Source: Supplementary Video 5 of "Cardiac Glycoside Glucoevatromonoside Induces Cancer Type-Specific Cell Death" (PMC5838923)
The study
The authors test glucoevatromonoside (GEV), a cardenolide from Digitalis lanata, on human cancer cell lines, and ask how cells respond to it in culture and in zebrafish xenografts.

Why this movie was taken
It belongs to a set comparing untreated A549 cells (human non-small cell lung cancer) with cells given GEV, etoposide, z-VAD, or GEV plus z-VAD. Here cells receive GEV (50 nM) and the pan-caspase inhibitor z-VAD (50 µM); by the methods, z-VAD is added 1 h before GEV. Single-panel, label-free greyscale brightfield images from an IncuCyte live-cell imager; no fluorescent marker. One image every 3 h up to 72 h; the usable frames run from day 0, 21:00 to day 3, 0:00 on the printed clock. Scale bar 400 µm.

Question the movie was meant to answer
How do the number, shape and attachment of A549 cells change, or not, over time under GEV when caspases are inhibited?

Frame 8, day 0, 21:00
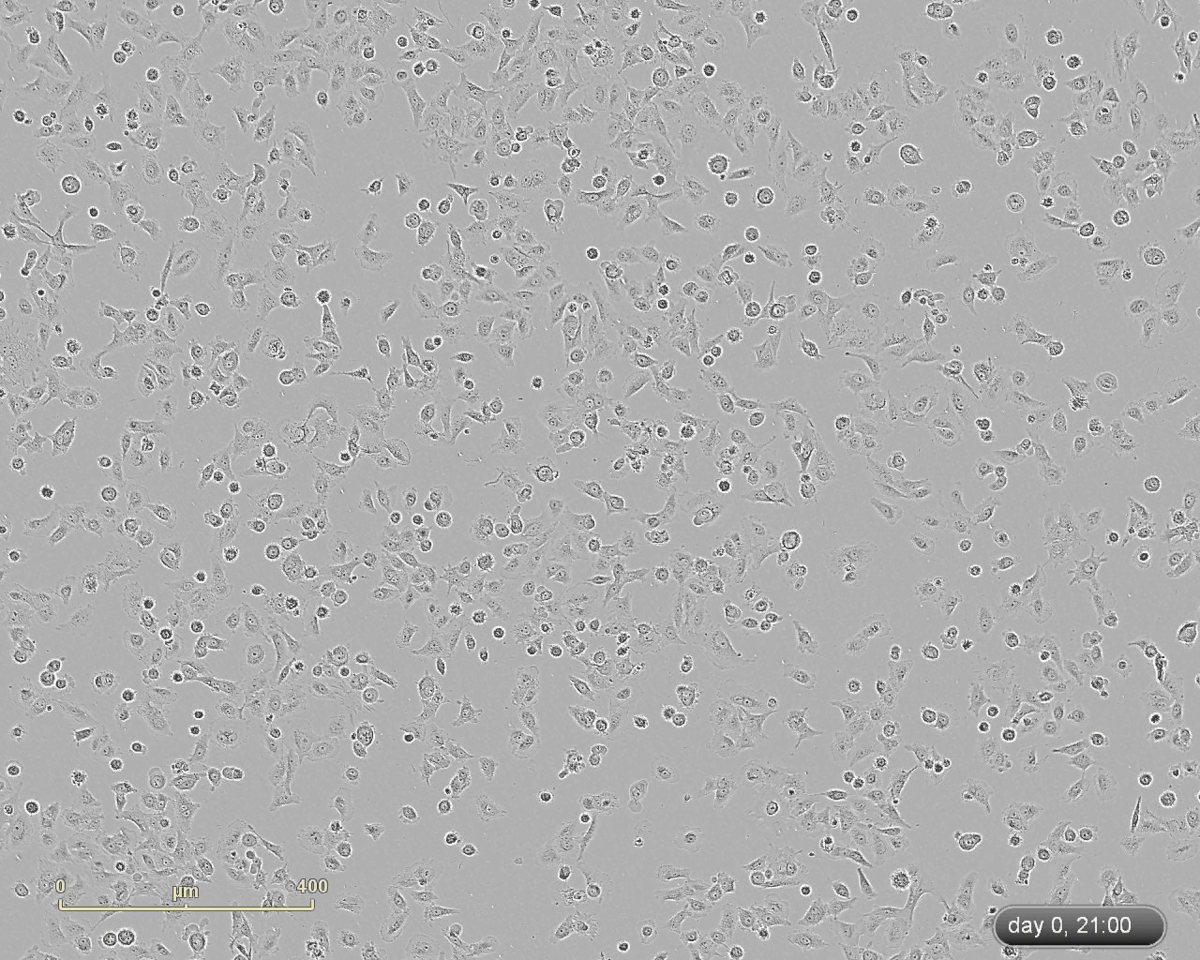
These are A549 cells, an epithelial-like human lung cancer line that normally spreads on plastic through integrin adhesions, divides and closes into a sheet. Like other animal cells, they rely on the Na⁺/K⁺-ATPase to keep sodium low and potassium high inside. Cardiac glycosides such as GEV are known to inhibit this pump; in other work, the resulting ion imbalance disturbs cell volume, suppresses protein synthesis and weakens adhesion. z-VAD blocks the caspases that carry out apoptosis, so the experiment asks whether cells can still round up, detach and die without them.

At 21 h on the clock, probably about that long after GEV was added, the population is mixed and subconfluent. Many cells are still attached and flat, polygonal or spindle-shaped, with nuclei and nucleoli visible, so adhesion and the cytoskeleton are still working in them. Scattered among them are many compact, refractile round cells that have lost most of their spreading, and a few look dark and granular or knobbly, suggesting damage. Some round cells could be in mitosis, but they seem too numerous for division alone; I suspect drug-induced loss of adhesion. A single label-free frame cannot show whether they are dead, or whether caspases are blocked.

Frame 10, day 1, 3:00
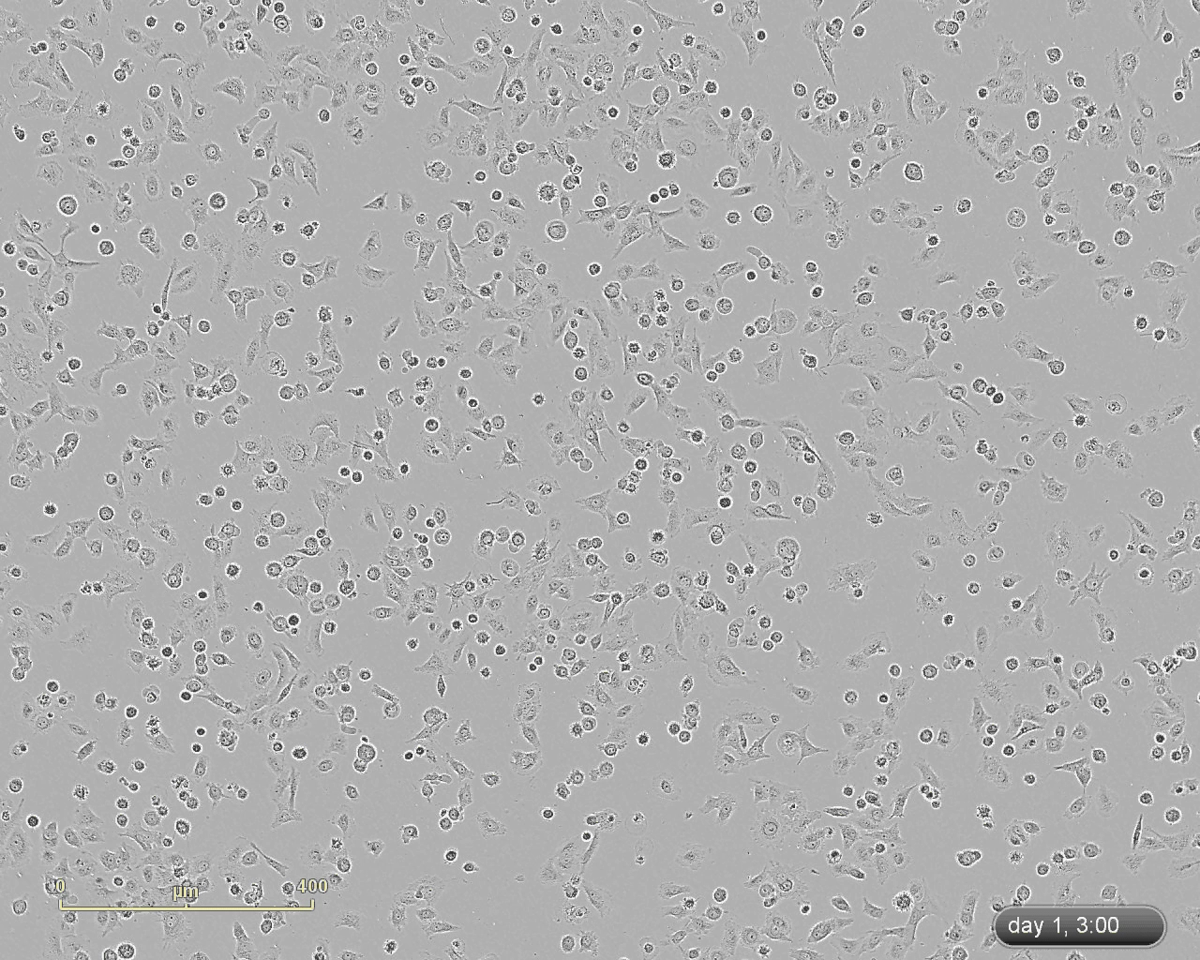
The A549 cells keep losing their spread shape a few at a time, so z-VAD has not stopped the rounding. In the middle of the field, a cluster of elongated cells at 21 h has become compact and refractile within about three hours, and round cells are now more common overall. Several isolated round cells stay round in place for the full six hours without re-spreading as paired daughters. Mitotic rounding usually lasts about an hour, so this strengthens the case for lasting loss of adhesion, probably from pump inhibition and falling synthesis of short-lived proteins, which cardiac glycosides cause in other human cells (PMC2788214).

The first surface failures also appear. Toward the right edge a swollen round cell, and toward the lower left another, become thin, nearly empty domes over condensed granular remnants by 3:00, so they have probably leaked despite z-VAD. More round cells have knobbly edges. In apoptosis, caspase-cleaved ROCK1 drives blebbing; here it could be caspase-independent contraction or incomplete inhibition. Many neighbours remain flat with clear nuclei, so the response is unsynchronised, and the open gaps are not filling.

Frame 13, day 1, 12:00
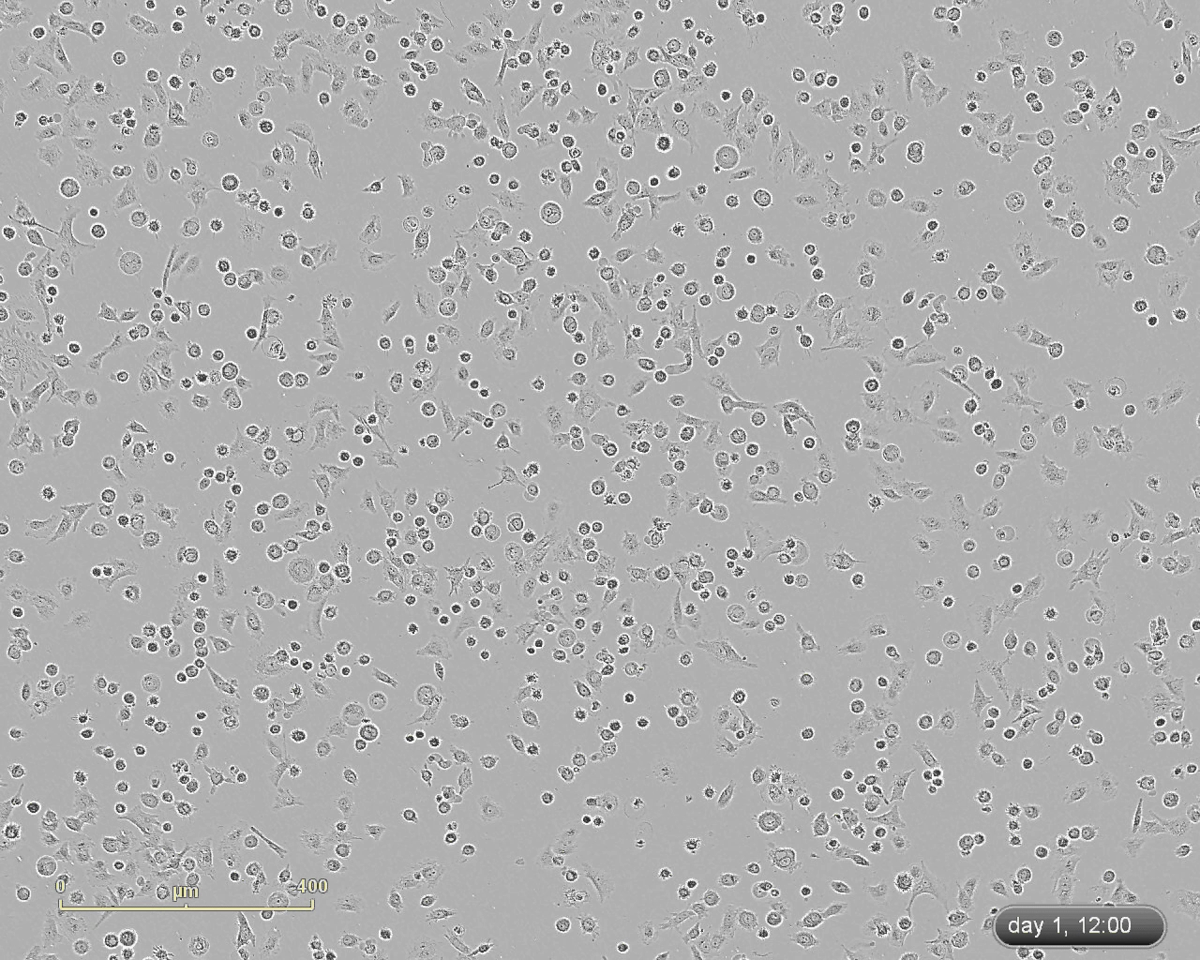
The A549 population keeps retracting over these nine hours, so caspase inhibition, if effective, does not stop the loss of spreading. Single cells are not all committed, though: left of the centre, a cell with a long tail draws in its body at 6:00, spreads again by 9:00 and is star-shaped at 12:00, so its adhesion and cytoskeleton still work. Near the centre, another elongated cell keeps its trailing process until 6:00, then pulls in much of it by 9:00. Compact round cells now make up a larger share, while scattered spindle and star-shaped cells remain.

Rounded cells mostly stay where they were, with no mass detachment, but they take different courses. Some are small and knobbly. Others swell: above and right of the centre, a rounding cell balloons to about 40 µm across by 6:00, pales by 9:00, and at 12:00 is a thin dome with its granular contents at one edge. Sodium and water gain after pump inhibition could drive the ballooning, and the emptying suggests that the membrane has failed. Necroptosis is possible under z-VAD, but the images cannot identify it.

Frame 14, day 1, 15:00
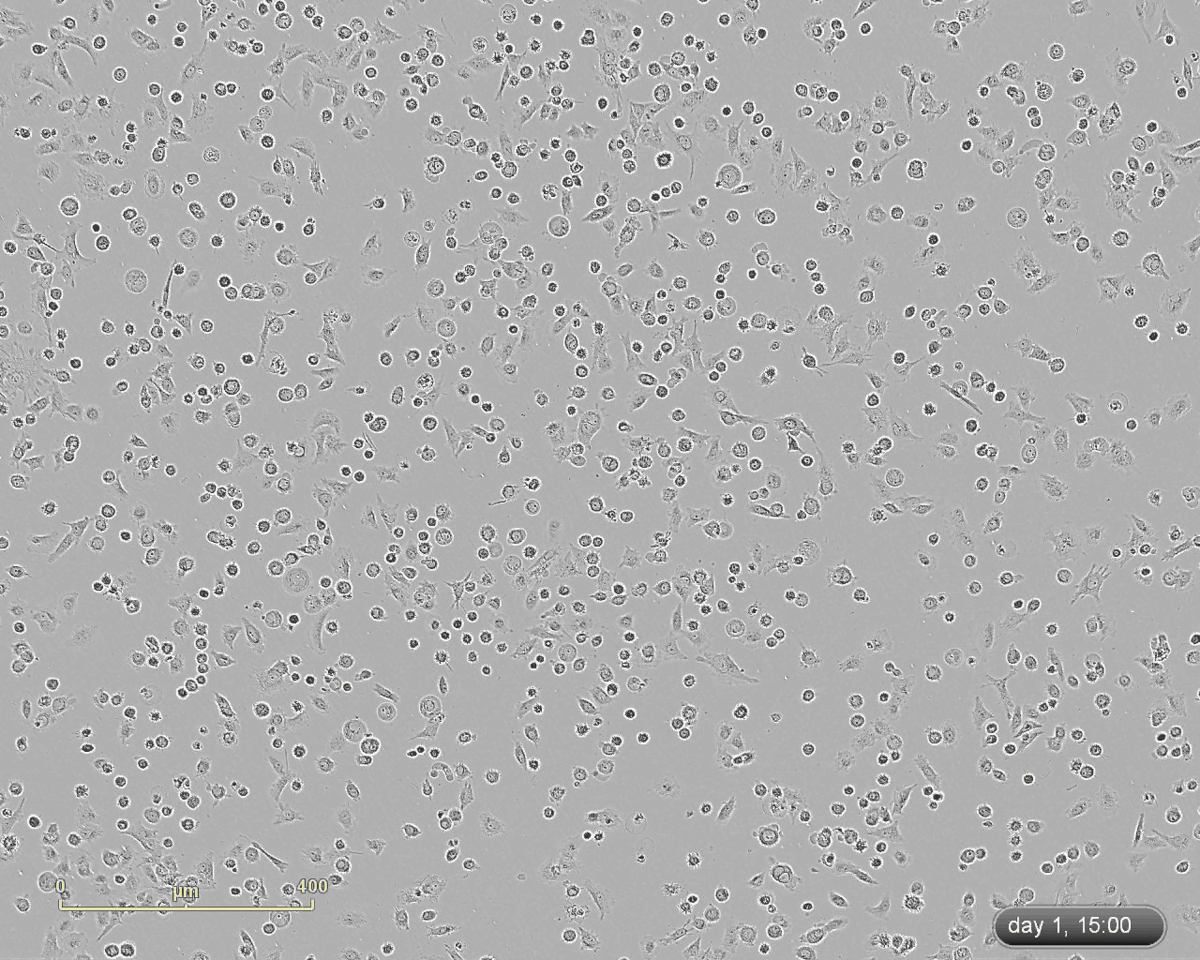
The A549 cells keep losing their spread shape cell by cell, and some that are already round now change further. Left of the centre, the star-shaped cell pulls most of its arms into a round body, leaving one tail. This fits the loss of adhesion to the plastic while contractile tension remains.

Round cells push out and withdraw smooth, pale bubbles. Near the centre, a rounded cell that had extended a long, curved bubble by 9:00 draws it back into a lobed body. At least two compact cells above the centre gain a bubble that was absent at 12:00; one of them had carried a longer bubble at 3:00 and 6:00 and lost it in between. Such bubbles probably form where membrane lifts off a weakened actin cortex and fluid pushes it out; that they can shrink again suggests that these cells still have an intact membrane and a contractile cortex. Another small, dark cell becomes a jagged body.

Failure also continues: one round cell right of the centre and one toward the lower left become thin domes over condensed remnants. Several spindle and flat cells hold their shape with visible nuclei, and most rounded cells stay near their neighbours.

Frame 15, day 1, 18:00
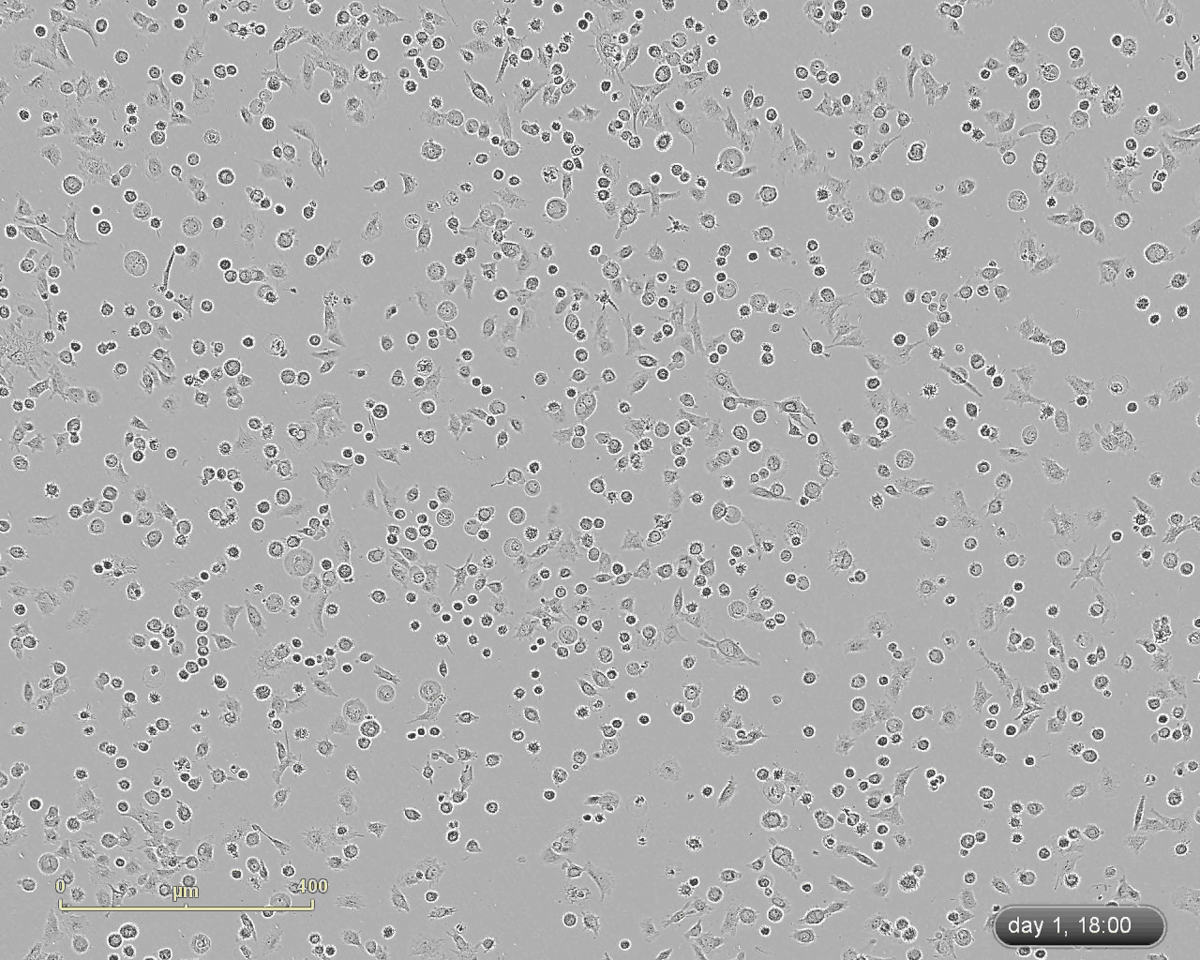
The A549 cells go on retracting without breaking away together, and the remaining spread cells are still joining the rounded group one by one. Left of the centre, an elongated cell with a long, curved arm collapses within three hours into a compact, knobbly body against a pale round neighbour. A small dark fragment remains near the former arm tip, suggesting that this contact held while the arm thinned and tore as actomyosin pulled in the rest. Below the centre, a flat spindle thickens in its middle but keeps both tails, probably at an earlier stage of the same process.

Round cells change more slowly. One cell keeps its smooth bubble throughout the interval; a typical apoptotic bleb usually retracts within minutes, so this favours lasting cortical detachment or swelling, although three-hour sampling could miss cycling. Many flat cells still show nuclei, and most rounded cells keep their neighbours, implying residual attachment or simply little disturbance after settling.

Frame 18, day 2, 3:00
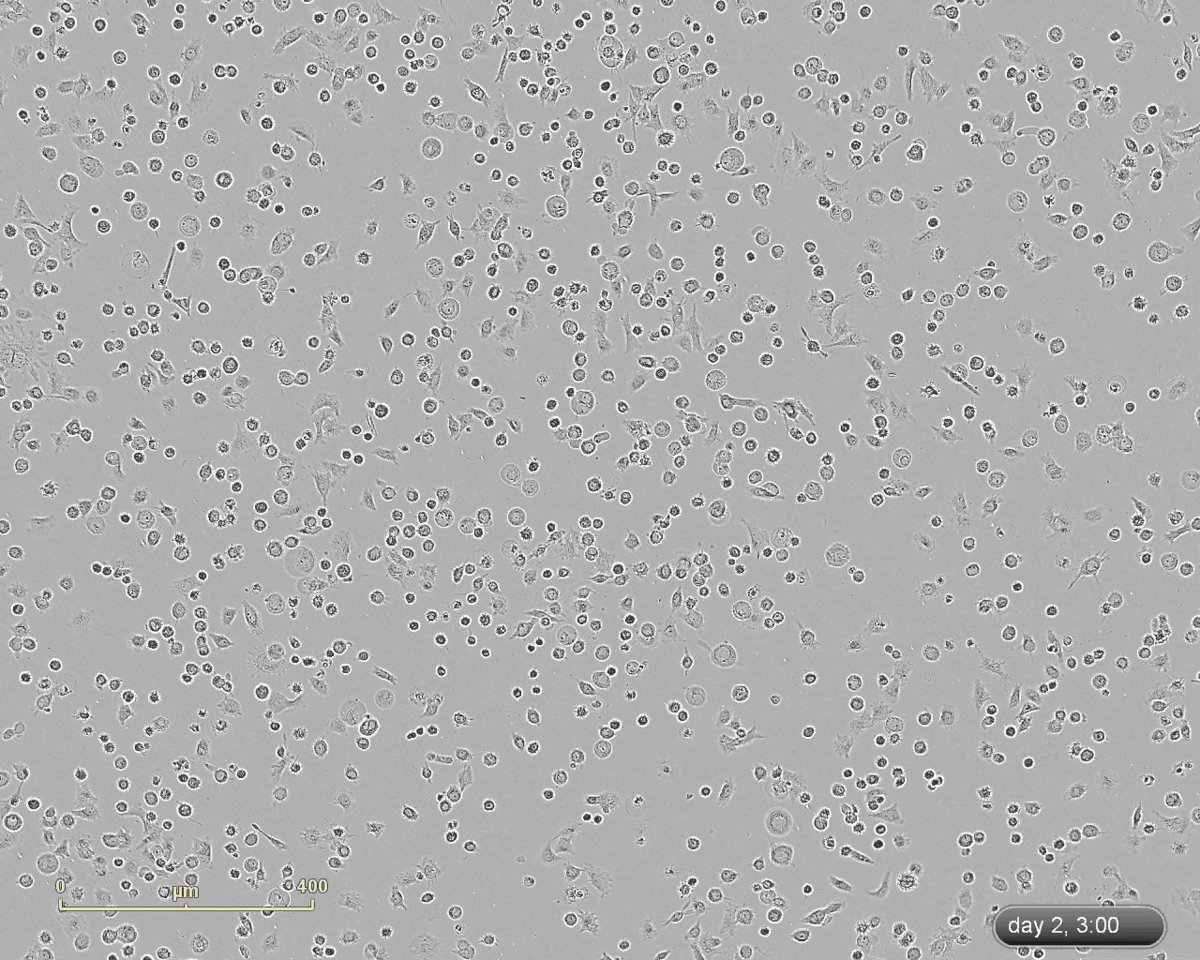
The A549 cells keep rounding, and more of them now become large, smooth and pale rather than small and knobbly. The spindle below the centre that had thickened between its two tails becomes a round body by 21:00, with a tail remnant at first, and is a large smooth sphere by 3:00. This supports the earlier guess that thickening precedes collapse.

Some already compact cells also enlarge: left of centre, a round cell loses its tail by 0:00 and swells and fades beside a pale neighbour, and toward the lower right a dark, knobbly cell widens from about 29 to 35 µm between 21:00 and 3:00. Classical apoptosis shrinks cells; swelling is what ouabain causes in dying non-rodent cells (PMC7498651), so sodium and water gain after pump inhibition, with a weakened cortex, is likely.

At least five swollen cells turn into ghosts over these nine hours, most ending as a thin dome with condensed contents at one edge, so leakage is now recurrent, although without a dye death is unproven. One earlier ghost at the lower left has gone by 21:00, leaving bare plastic. Many small, dark cells barely change, some flat cells persist, and there is still no mass detachment.

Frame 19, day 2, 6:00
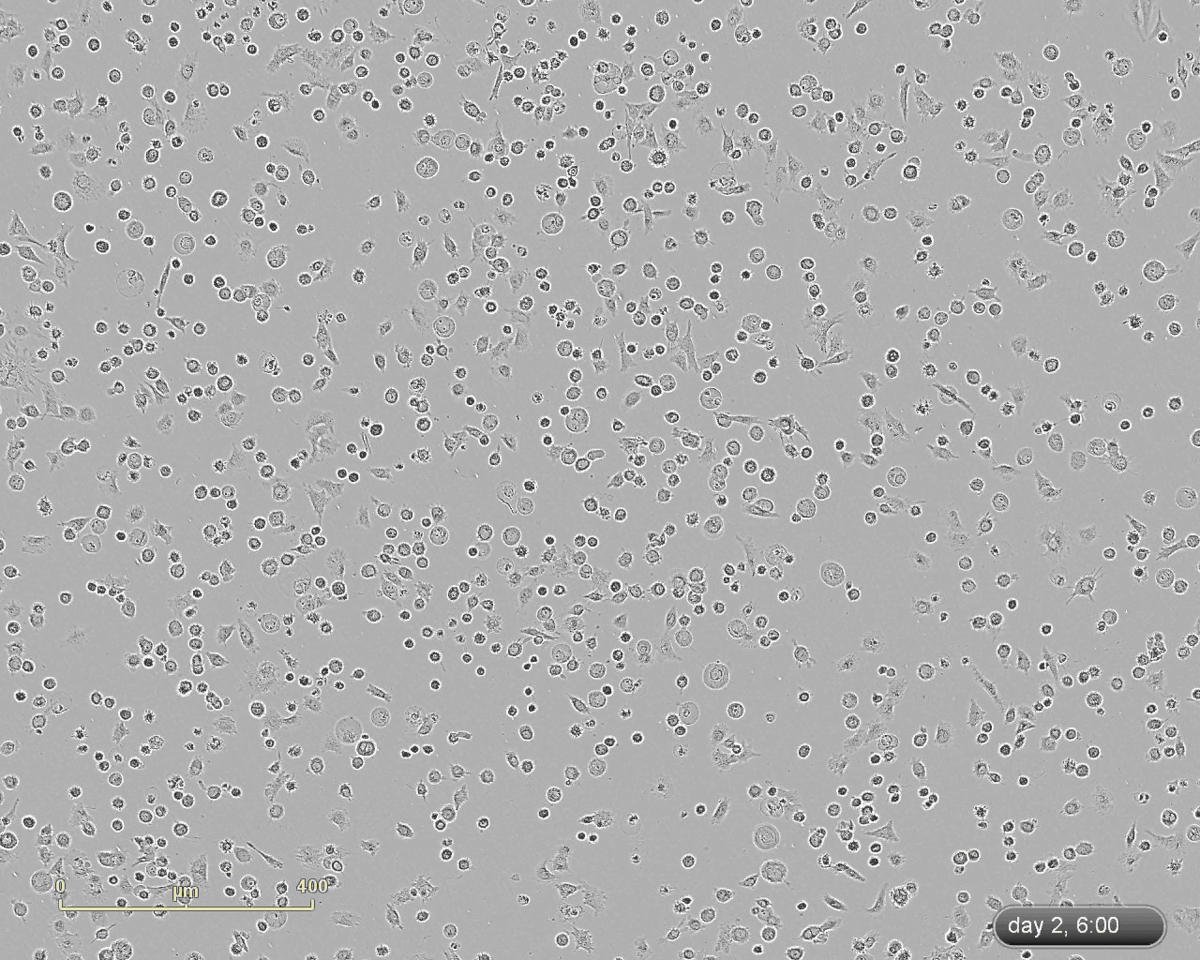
Swollen A549 cells go on losing the integrity of their surface, while rounding continues only slowly elsewhere. Above the centre, a round cell about 38 µm wide beside a spindle loses its sharp, even outline within three hours. Its granular contents collect at one edge beneath a thin, nearly empty membrane dome, and a very large pale cell left of and below the centre fails in the same way. The membrane has probably lifted off a failed cortex and may have leaked, as in the earlier ghosts. This is consistent with swelling ending in lysis, but it cannot separate necroptosis from other necrosis or late apoptosis.

Left of the centre, one of a pair of pale round cells becomes teardrop-shaped with a narrow tail, so the swollen form is not always a stable sphere. Right of the centre, a flat cell narrows into a spindle beside a dark cell whose long arms shorten, showing that retraction continues. Several flat cells and many small, dark round ones barely change. Neighbours remain together, with no mass detachment.

